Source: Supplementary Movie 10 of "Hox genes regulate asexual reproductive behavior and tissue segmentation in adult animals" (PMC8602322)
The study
The authors silence each Hox gene by RNAi feeding in adult asexual Schmidtea mediterranea, which reproduce by transverse fission (tearing off a posterior piece that regenerates into a new worm). They test what each gene does in the division of the body into fission segments and in fission behaviour.

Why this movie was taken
Slow time-lapse filming (one image every 5 min) follows whole fission attempts but cannot show fast body movements. This is a faster, closer recording of one live hox3b RNAi worm (17 RNAi feedings), taken after it had begun a fission attempt. It is a single view of the whole animal on a dark background, taken with a Leica M205 microscope. No fluorescent marker is described; the worm shows its natural colour. Images were acquired at 10 frames per second and the movie plays at 5X speed. About half of the file's frames are repeats, so the exact time per file frame is unsure. No clock or scale bar is visible in the first and last frames.

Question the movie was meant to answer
How do the body's shape and tissues move, and where along the body, during a fission attempt in a worm with hox3b silenced?

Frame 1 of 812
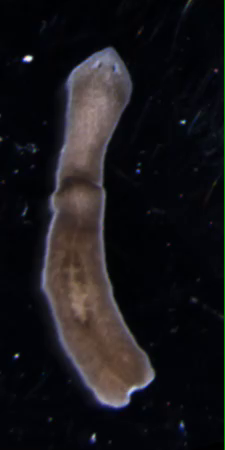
The animal is a planarian, a flatworm without a skeleton that changes shape by using layers of circular, longitudinal and diagonal body-wall muscle against its soft, nearly incompressible tissue. It normally glides on ventral cilia over secreted mucus. To divide, planarians usually anchor the tail with adhesive secretions, then stretch the body by repeated muscular pulses until a narrowed waist, commonly behind the pharynx, tears. Stem cells called neoblasts later supply the new tissue for both pieces. Hox genes encode transcription factors expressed in regional patterns along the body. Silencing hox3b therefore tests whether this gene is needed for a fission attempt to end in a tear, and where the body deforms.

The worm is still in one piece, with its two-eyed head at one end and the pale pharynx along the midline well behind the middle. The body wall is already deformed in front of the pharynx, where a sharp transverse crease borders a short bulge, probably a local contraction that has gathered tissue into a fold. The tail margin is broad and notched; it may be gripping the dish or carry an old injury. One frame cannot show adhesion, or which way the fold is moving.

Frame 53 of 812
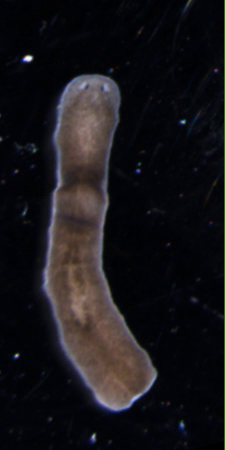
The worm is shortening its front end while everything behind the neck stays nearly put. The head withdraws steadily at first, then more slowly, and its pointed tip rounds off. The region between head and crease loses roughly a fifth of its length as its narrow neck broadens by about a quarter, as expected when longitudinal muscle shortens tissue of nearly constant volume. Tissue converges on the neck base, just ahead of the main crease: head-side tissue slides tailward, tissue behind creeps slightly headward, and the neck base itself hardly moves. The retraction therefore puts no visible pull on the pharynx, so the stillness of the pharynx and tail alone says little about posterior grip. Some hold on the dish, perhaps reaching forward to the neck base, is probable, though adhesion cannot be seen.

The bulge in front of the pharynx persists, but its side bump flattens and a second transverse line sharpens at its rear edge. It now looks like a short band held between two folds, rather than a wave travelling along the body. The tail notch has become much shallower, which favours a muscular pucker in the margin over the old injury I suggested. No waist or tear has appeared.

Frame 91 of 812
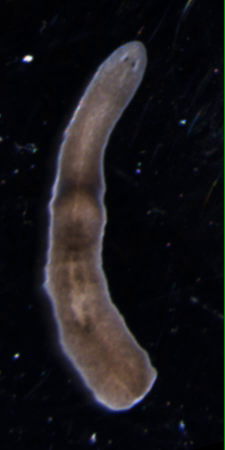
The worm has reversed its stroke: after a brief pause in the retracted state, it re-extends its front end and swings the head to one side. The region ahead of the main crease lengthens by over 40% and narrows by roughly a quarter, as expected when circular muscle squeezes nearly incompressible tissue while longitudinal muscle relaxes. Longitudinal muscle on the inner side of the bend probably shortens more to steer it. Early in the extension, the head margin puckers into a brief off-centre point, then rounds off, suggesting local muscle activity or momentary contact with the dish.

The neck base is again nearly stationary, and tissue parts around it: the head side advances while the main crease and the trunk behind it slide a little tailward. The front is thus lengthening in both directions, with only the pharynx and tail staying still behind. The rear fold softens and travels toward the pharynx as a finer crease. My description of a band held between two folds was therefore too static: its rear boundary moves backward, as a contraction wave or displaced tissue would. No waist appears near the tail, and the front end's narrowing is reversible shape change so far, not tearing.

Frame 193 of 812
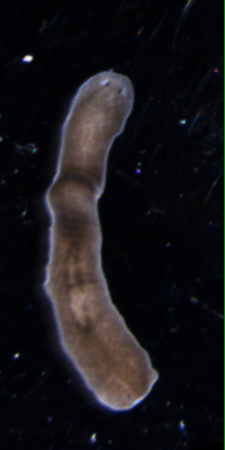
The worm tops out its extension and then makes a second retraction, which begins in the head. The head changes from a point into a broad spade over a still-narrow neck: the tissue just behind the tip shortens by about 30% and widens by about half, with little change in the area seen from above. Longitudinal shortening with circular relaxation explains this without any thinning. The head then backs toward the pharynx and narrows again as the neck thickens, so shortening probably spreads tailward.

A fine crease near the pharynx keeps moving tailward after the head has turned back, so the advancing front is not simply pushing it; a peristaltic wave fits better. A new fold then sharpens ahead of the old crease. Behind it one margin caves in and the trunk briefly bends into an S, which opens while the head is still withdrawing and leaves tissue bulging at both margins. The neck base, pharynx and tail barely move meanwhile. Folds here dissolve and re-form, so none marks a fixed breakage plane yet, and no waist forms behind the pharynx.

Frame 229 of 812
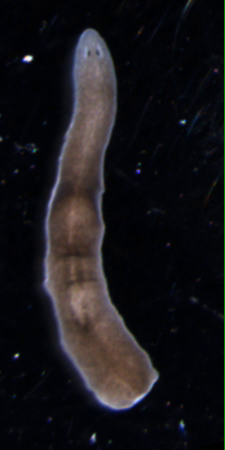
The worm relaxes from its second retraction, then launches another extension. While the head is still parked, the sharp front fold softens and its side bulges flatten, so longitudinal muscle probably lets go before circular muscle squeezes. The head then advances at a fairly steady pace, straightens and tapers to a narrow tip, and the tissue from head to pharynx lengthens by about a fifth.

The faint crease behind the bulge starts sliding tailward before the head sets off, then sharpens just in front of the pharynx as the extension proceeds, and the bulge follows it backward. Because this movement leads the extension, push from the elongating front cannot start it; a contraction wave running tailward probably does, with displaced tissue adding to it later. Around the nearly stationary neck base, tissue again parts both ways, headward in front and tailward behind.

The pharynx and tail stay fixed, consistent with a hold on the dish somewhere behind the neck. Deformation remains concentrated in front of the pharynx, with no waist or tear behind it.

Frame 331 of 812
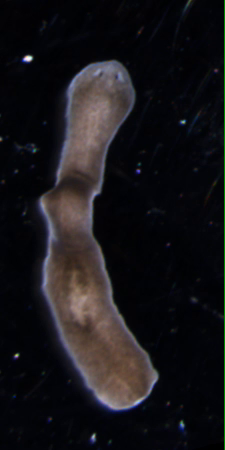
The worm begins a third retraction, and this time it also narrows the body in front of the pharynx. The extension tops out, the head spreads into a spade over half again as wide as its own tissue shortens lengthwise, and only then does the front withdraw, quickly at first and almost stopping by the end. The second retraction ran in the same order, so it looks like a longitudinal contraction that starts at the head and moves tailward; the head's withdrawal argues against a firm hold there.

The crease ahead of the pharynx keeps travelling after the head turns back and reaches the pharynx before fading, again as a tailward wave would. A new fold sharpens farther forward, just behind the neck base, with a strong bulge on one margin, and the tissue between it and the pharynx narrows by about a fifth. The neck base hardly moves, so the retracting front is not squeezing this trunk. Local circular contraction, with trunk tissue creeping headward, probably makes the shallow waist. Whether it will reverse is unclear. The tail stays fixed, with no waist or tear behind the pharynx.

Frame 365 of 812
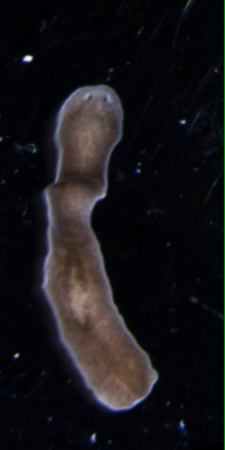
The worm's third retraction was not over. After a short hold, the head backs toward the pharynx again, slowly and then faster, so the near-stop I described was a pause between two bouts of longitudinal shortening. Tissue from head to main fold loses nearly a fifth of its length while the neck thickens by about a fifth, so the shortening that first spread the head has now reached the neck.

As the head withdraws, its leading margin is briefly drawn into a sharp off-centre point, which then rounds off. A small patch sticking to the dish and letting go would produce this, though local muscle could too; weak, temporary hold now seems plausible.

The front also swings sideways. The fold straightens across the body, and its bulge shrinks on one margin while growing on the other, where the broadening front overhangs the waist. The neck base stays nearly in place, so the swing of the thickened front about it probably moves the bulge across. The waist in front of the pharynx keeps nearly the same width, so circular muscle may be holding it, but it is not progressing toward a tear. The pharynx and tail remain fixed.

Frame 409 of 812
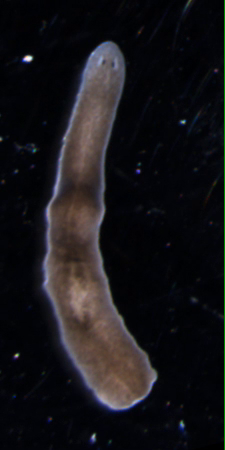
The worm finishes its third retraction, pauses, then re-extends, and the waist in front of the pharynx refills. The fold and its side overhang soften while the head is still parked, repeating the earlier sequence of longitudinal relaxation before circular squeeze. The head margin then tapers while the tissue behind it stays broad, and narrowing reaches that tissue later. Circular contraction therefore probably spreads tailward from the head. Advance starts slowly and accelerates, and head-to-pharynx length grows by about a quarter from its shortest.

Meanwhile the bulge slides backward, the waist widens by roughly 15%, and a faint crease reappears just ahead of the pharynx. Lengthening tissue probably pushes backward into this region as circular muscle there relaxes. This settles my open question: the waist was reversible, not a step toward a tear. Pharynx and tail stay put, again consistent with posterior grip, and no narrowing develops behind the pharynx.

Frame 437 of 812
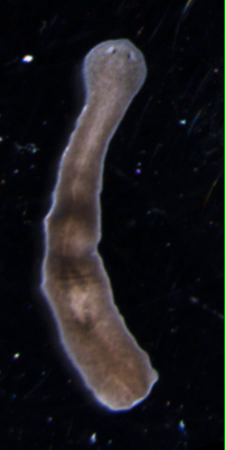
The worm tops out its third re-extension and enters the head-spreading stage that preceded its last two retractions. The tapered tip advances, stops, then blunts, while the eyes keep moving forward a little longer, pause and slip back only slightly. With the tip going back while the tissue behind still comes forward, the head is shortening lengthwise: its tissue loses roughly 40% of its length and widens by about half, with almost no change in the area seen from above. Longitudinal muscle contracting locally as circular muscle relaxes is therefore enough to make the spade, and the retraction has in effect begun at the head. The neck stays narrow, so the shortening has not yet reached it.

During the advance, the bulge ahead of the pharynx slides farther backward and stops as the neck finishes lengthening. A sharp notch forms at its rear on the inner side of the body's bend, and several fine creases deepen against the pharynx, which is nudged slightly tailward. Here the timing suits backward push crumpling tissue against the held rear, with bending concentrating compression on the inner margin. The tail stays fixed, and no waist appears behind the pharynx.

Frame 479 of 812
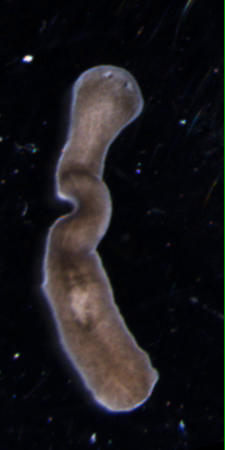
The worm carries out the retraction its spread head foreshadowed, its fourth, and the body in front of the pharynx kinks into an S. The head backs up almost steadily, slowing at the end, and widens slightly more. A fold forms early behind the neck and stays nearly in place as head-to-fold length falls by about a fifth, as longitudinal shortening predicts.

Just behind that fold, one margin caves in and the other bows outward. The indentation deepens as the head withdraws and lies opposite and ahead of the older notch. Yet the neck base and pharynx hardly move, so the withdrawing head is not pressing the trunk shorter. Instead the trunk's own midline lengthens by about 6% while its mean width falls by roughly 15%. Circular contraction that narrows and lengthens the trunk between two nearly fixed ends would make it buckle sideways; one-sided longitudinal contraction may help, and some tissue may be tucked underneath.

The creases against the pharynx soften. Pharynx and tail stay fixed, the tissue remains continuous, and no waist forms behind the pharynx. The earlier waist here refilled, so this pinch may too.

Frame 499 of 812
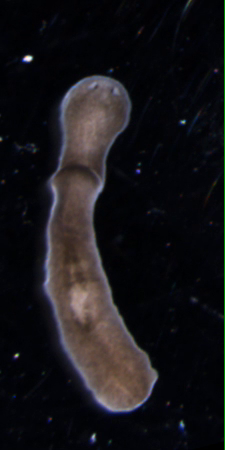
The worm straightens its S-kink while the head keeps backing up, so the fourth retraction was still under way. The head withdraws fairly steadily, swings to one side and stays spread, while the tissue from head to fold shortens by a further 15% or so. The indentation opens abruptly, mostly within the first half of this interval, and the older notch on the opposite margin smooths out too.

As it opens, trunk tissue surges headward toward the nearly stationary neck base and the excess midline length disappears. Longitudinal muscle in the trunk taking up its own slack would do this, perhaps helped by forward pull from the shortening front. The narrowest point recovers by about a tenth, but the tissue just behind it narrows, leaving a longer, more even waist in front of the pharynx. This follows the second retraction, whose S also opened while the head was still withdrawing. The fold sharpens into a full arc with shoulders on both margins, as if slack is being gathered there. Pharynx and tail stay fixed, with no tear or waist behind the pharynx.

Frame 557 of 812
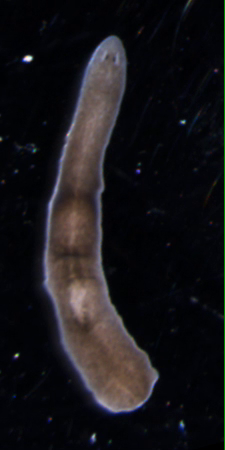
The worm ends its fourth retraction and re-extends, undoing the waist again. At first the head keeps backing up, ever more slowly, and the inner margin briefly overhangs the waist. While the head is parked, the fold softens, again suggesting that longitudinal muscle relaxes first.

The tip then tapers and the gap between the eyes shrinks to about half, while shoulders remain at the back of the head and smooth out later. This supports circular contraction starting in the head and spreading tailward. Advance is fairly steady, and head-to-pharynx length grows by about a quarter from its shortest.

The waist widens by roughly a quarter as the bulge slides toward the pharynx. Its diffuse rear edge travels tailward and sharpens into a crease only once extension is well under way, consistent with displaced tissue piling up against the held rear, though a contraction wave remains possible. Pharynx and tail stay fixed. Each stroke so far is reversible, with no lasting narrowing or tear behind the pharynx.

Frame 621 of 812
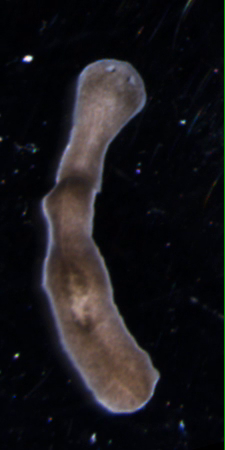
The worm tops out its extension and begins a fifth retraction. The head blunts and widens before it backs up, then keeps its spade shape as withdrawal continues, slowing somewhat. The head's tissue shortens by roughly 40% as it widens, with its area from above almost unchanged, so longitudinal contraction starts in the head and the rest of the front follows. The eyes tilt as the head turns toward the inner side of the body's bend, suggesting stronger shortening there.

The old diffuse fold fades and a sharp one replaces it farther forward, beside a small step in the inner margin that hardly moves throughout. This step lies close to the neck base, which also stays nearly still, so a temporary hold there is plausible. The crease against the pharynx goes on moving tailward and sharpens after the head has turned back, as in the second and third retractions, which fits a contraction wave better than push from the front. It then smooths out as the outer margin bulges behind the new fold and the tissue before the pharynx narrows by about a sixth. The earlier waists here refilled, so this one need not lead to tearing. Pharynx and tail stay fixed, with no waist or tear behind the pharynx.

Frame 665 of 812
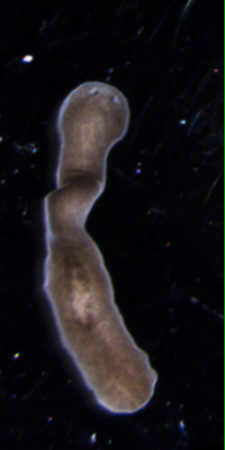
The worm continues its fifth retraction and buckles the body in front of the pharynx into an S again. The head backs up slowly, almost stalls, then accelerates, shortening the head-to-fold region by about a fifth. The neck thickens by a similar proportion while head width hardly changes, so longitudinal shortening is now acting mainly behind the already spread head, as expected of a contraction moving tailward. The head also swings toward the outer side of the bend, reversing its earlier turn.

The fold sharpens into an arc. Behind it the inner margin caves in, while the front overhangs the waist on that side. The neck base still hardly moves, and the trunk's midline lengthens by about 2% as it narrows slightly, so this kink probably comes from the trunk narrowing and lengthening between nearly fixed ends, bent by the head's swing, rather than from compression by the withdrawing front. It is shallower than the S of the fourth retraction and opens on the opposite margin. The small inner step stays put, then shifts outward, so any hold there is probably weak. The pharynx and tail remain fixed, with no tear.

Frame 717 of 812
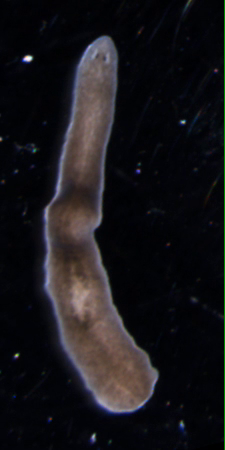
The worm finishes its fifth retraction and re-extends, again reversing the waist. The head backs up ever more slowly, and the front fold softens around the turnaround, fitting longitudinal relaxation before circular squeeze. The head then tapers, its eye spacing falling to less than half. Advance starts slowly, becomes fast, then eases, lengthening the tissue from head to pharynx by about 30%. Early on, shoulders at the back of the head stay almost in place while the tip shoots ahead of them. They smooth out later, supporting a circular contraction that spreads tailward from the head, though a brief hold at the shoulders is possible.

The kink behaves differently from last time: it does not straighten during retraction. The inner overhang slides tailward, the waist refills by roughly a quarter, and the open indentation closes into a small notch as a diffuse fold develops ahead of the pharynx. Backward push crumpling tissue against the held rear would explain this. Pharynx and tail stay fixed, with no tear.

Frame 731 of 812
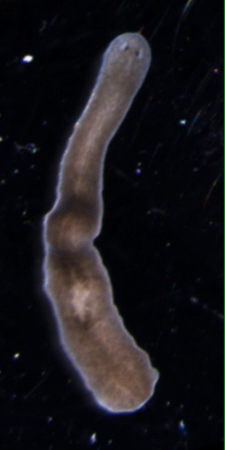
The worm tops out its fifth re-extension, steers toward the inner side of its body bend, and starts the head spreading that has preceded most of its retractions. The front swings slowly, then faster, hinging at an elbow on the inner neck margin, where longitudinal muscle probably shortens more. The eyes keep advancing briefly after the tip stops, then pause, while the tapered tip blunts and the head widens by roughly 30%. Tissue still coming forward behind a stopped tip means the head is shortening lengthwise, so the blunting probably marks the first longitudinal contraction of the next retraction; some flattening could add to it. The neck behind it stays narrow, so strong shortening has not visibly reached it.

During the advance, the bulge ahead of the pharynx slides tailward together with the inner notch, and the diffuse fold at its rear sharpens into a crease. This fits tissue crumpling backward against the held rear, though a travelling contraction remains possible. The pharynx and tail barely move, and no waist or tear forms behind the pharynx.

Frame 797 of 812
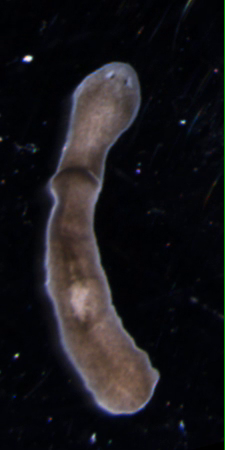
The worm carries out a sixth retraction that closely repeats its fourth. The head does most of its spreading early, then keeps its width while backing up almost steadily, shortening the head-to-fold region by over a fifth, as expected from longitudinal shortening behind the spade. An off-centre point at the head margin sharpens early and rounds off later, again allowing for a weak, temporary hold.

Ahead of the pharynx, the outer margin caves in opposite the inner notch, forming an S that deepens while the neck base, pharynx and tail hardly move. The trunk's midline lengthens by about 5% as it does so, again suggesting that the trunk lengthens itself between nearly fixed ends. The S then opens quickly while the head is still withdrawing, as trunk tissue moves headward, leaving a longer, even waist about a fifth narrower than the bulge before the stroke, below an arc-shaped fold. Longitudinal contraction in the trunk probably takes up the slack. Since the second retraction the deep indentation has changed margin from each stroke to the next.

Across these strokes, deformation stays concentrated in front of the pharynx, with no tear. One worm without a control cannot attribute this to hox3b loss.

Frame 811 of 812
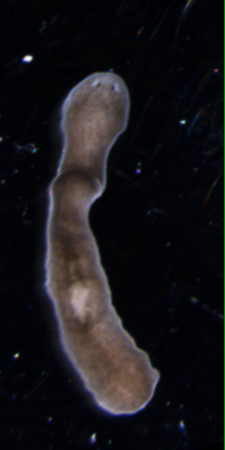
The worm is still in its sixth retraction, and the straightened waist begins to bend again, this time toward the other side. The head backs up by small, fairly steady steps while swinging toward the outer side of the body's bend, and head-to-fold length falls by roughly a tenth as the neck thickens slightly, so longitudinal muscle is still shortening the front. The front pivots about the fold: its inner corner pushes outward, the margin just behind caves in, and the outer shoulder's notch smooths out. The fourth retraction also gained an inner overhang after its outer kink had opened. The neck base does not move measurably here, so compression from the front is unlikely; the front's swing probably bends this flexible region to the side it loads.

The even waist I described was therefore temporary. Its narrowest width hardly changes, so it is being bent more than pinched. The pharynx and tail remain fixed, consistent with a hold on the dish behind the neck. The recording ends mid-stroke with the body intact, so whether this attempt later tears or is abandoned cannot be known.

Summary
A planarian deforms itself by working body-wall muscle against soft, nearly incompressible tissue. Longitudinal muscle probably shortens and thickens the front, and circular muscle narrows and lengthens it. In known fission, a gripping tail and a pulling front put tension on the body until a waist tears. The authors call the behaviour here Phase I peristalsis.

The worm drove its front through six retractions, around frames 1–59, 99–209, 239–379, 419–527, 565–687 and 727–811, the last unfinished; seconds cannot be assigned reliably. Five re-extensions separated them, each about three times quicker than the retractions. Full extension reached nearly the same length every time, whereas retraction depth varied. From the second retraction on, the head shortened and spread first, and the neck thickened later. Tissue parted around, or converged on, a nearly stationary neck base. Behind it the trunk moved opposite to the head, tailward during extension, and formed folds, S-shaped kinks and waists that later refilled. Pharynx and tail barely moved. The tail notch present at frame 1 disappeared. The worm ended intact, mid-retraction.

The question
The movie answers this partly. It shows clearly where this worm moves: the front shortens and lengthens ahead of the neck base, and the trunk between neck base and pharynx folds, narrows and kinks. Compare extension in frames 229, 557 and 731 with retraction in frames 365, 479, 665 and 811. Creases travel tailward toward the pharynx, sometimes starting before the head extends (193–211) and continuing after it turns back (99–121, 239–263, 565–583), as peristalsis predicts. Waists reversed with each completed re-extension, and none developed behind the pharynx, where planarians commonly tear. The movie does not show adhesion, muscle activity or the attempt's outcome. The companion close-up of a hox3a+hox3b worm also shows folds and sideways kinks, but it is not a control. Neither the site of deformation nor the absence of a tear can be attributed to hox3b silencing.

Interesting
1. Retraction starts in the head (frames 97–121, 239–271, 419–445, 565–595). Its tissue shortens by 30–40% and widens by about half with nearly constant area from above, so longitudinal contraction suffices and flattening is not needed. The geometry is well supported; the muscle is inferred. Calcium imaging in muscle, if achievable, would test it.

2. The trunk kinks without being squeezed by the head. Neck base and pharynx hardly move while the trunk's midline lengthens by about 5–6% (437–479, 731–773), so it probably buckles by lengthening between nearly fixed ends. The deep indentation changes margin at each stroke: outer 163, inner 365, outer 479, inner 665, outer 765. Five strokes are few, so the alternation could be chance or a memory left by the previous notch. Surface marks and local muscle relaxation would separate these.

3. The nearly stationary neck base could be a second grip or simply the balance point where lengthening tissue pushes both ways. I am fairly confident of the stillness, to within a few percent of body length, not of the cause. Contact imaging and traction-force measurement, in control and hox3b RNAi worms, would decide and would show whether hox3b changes the anchoring.

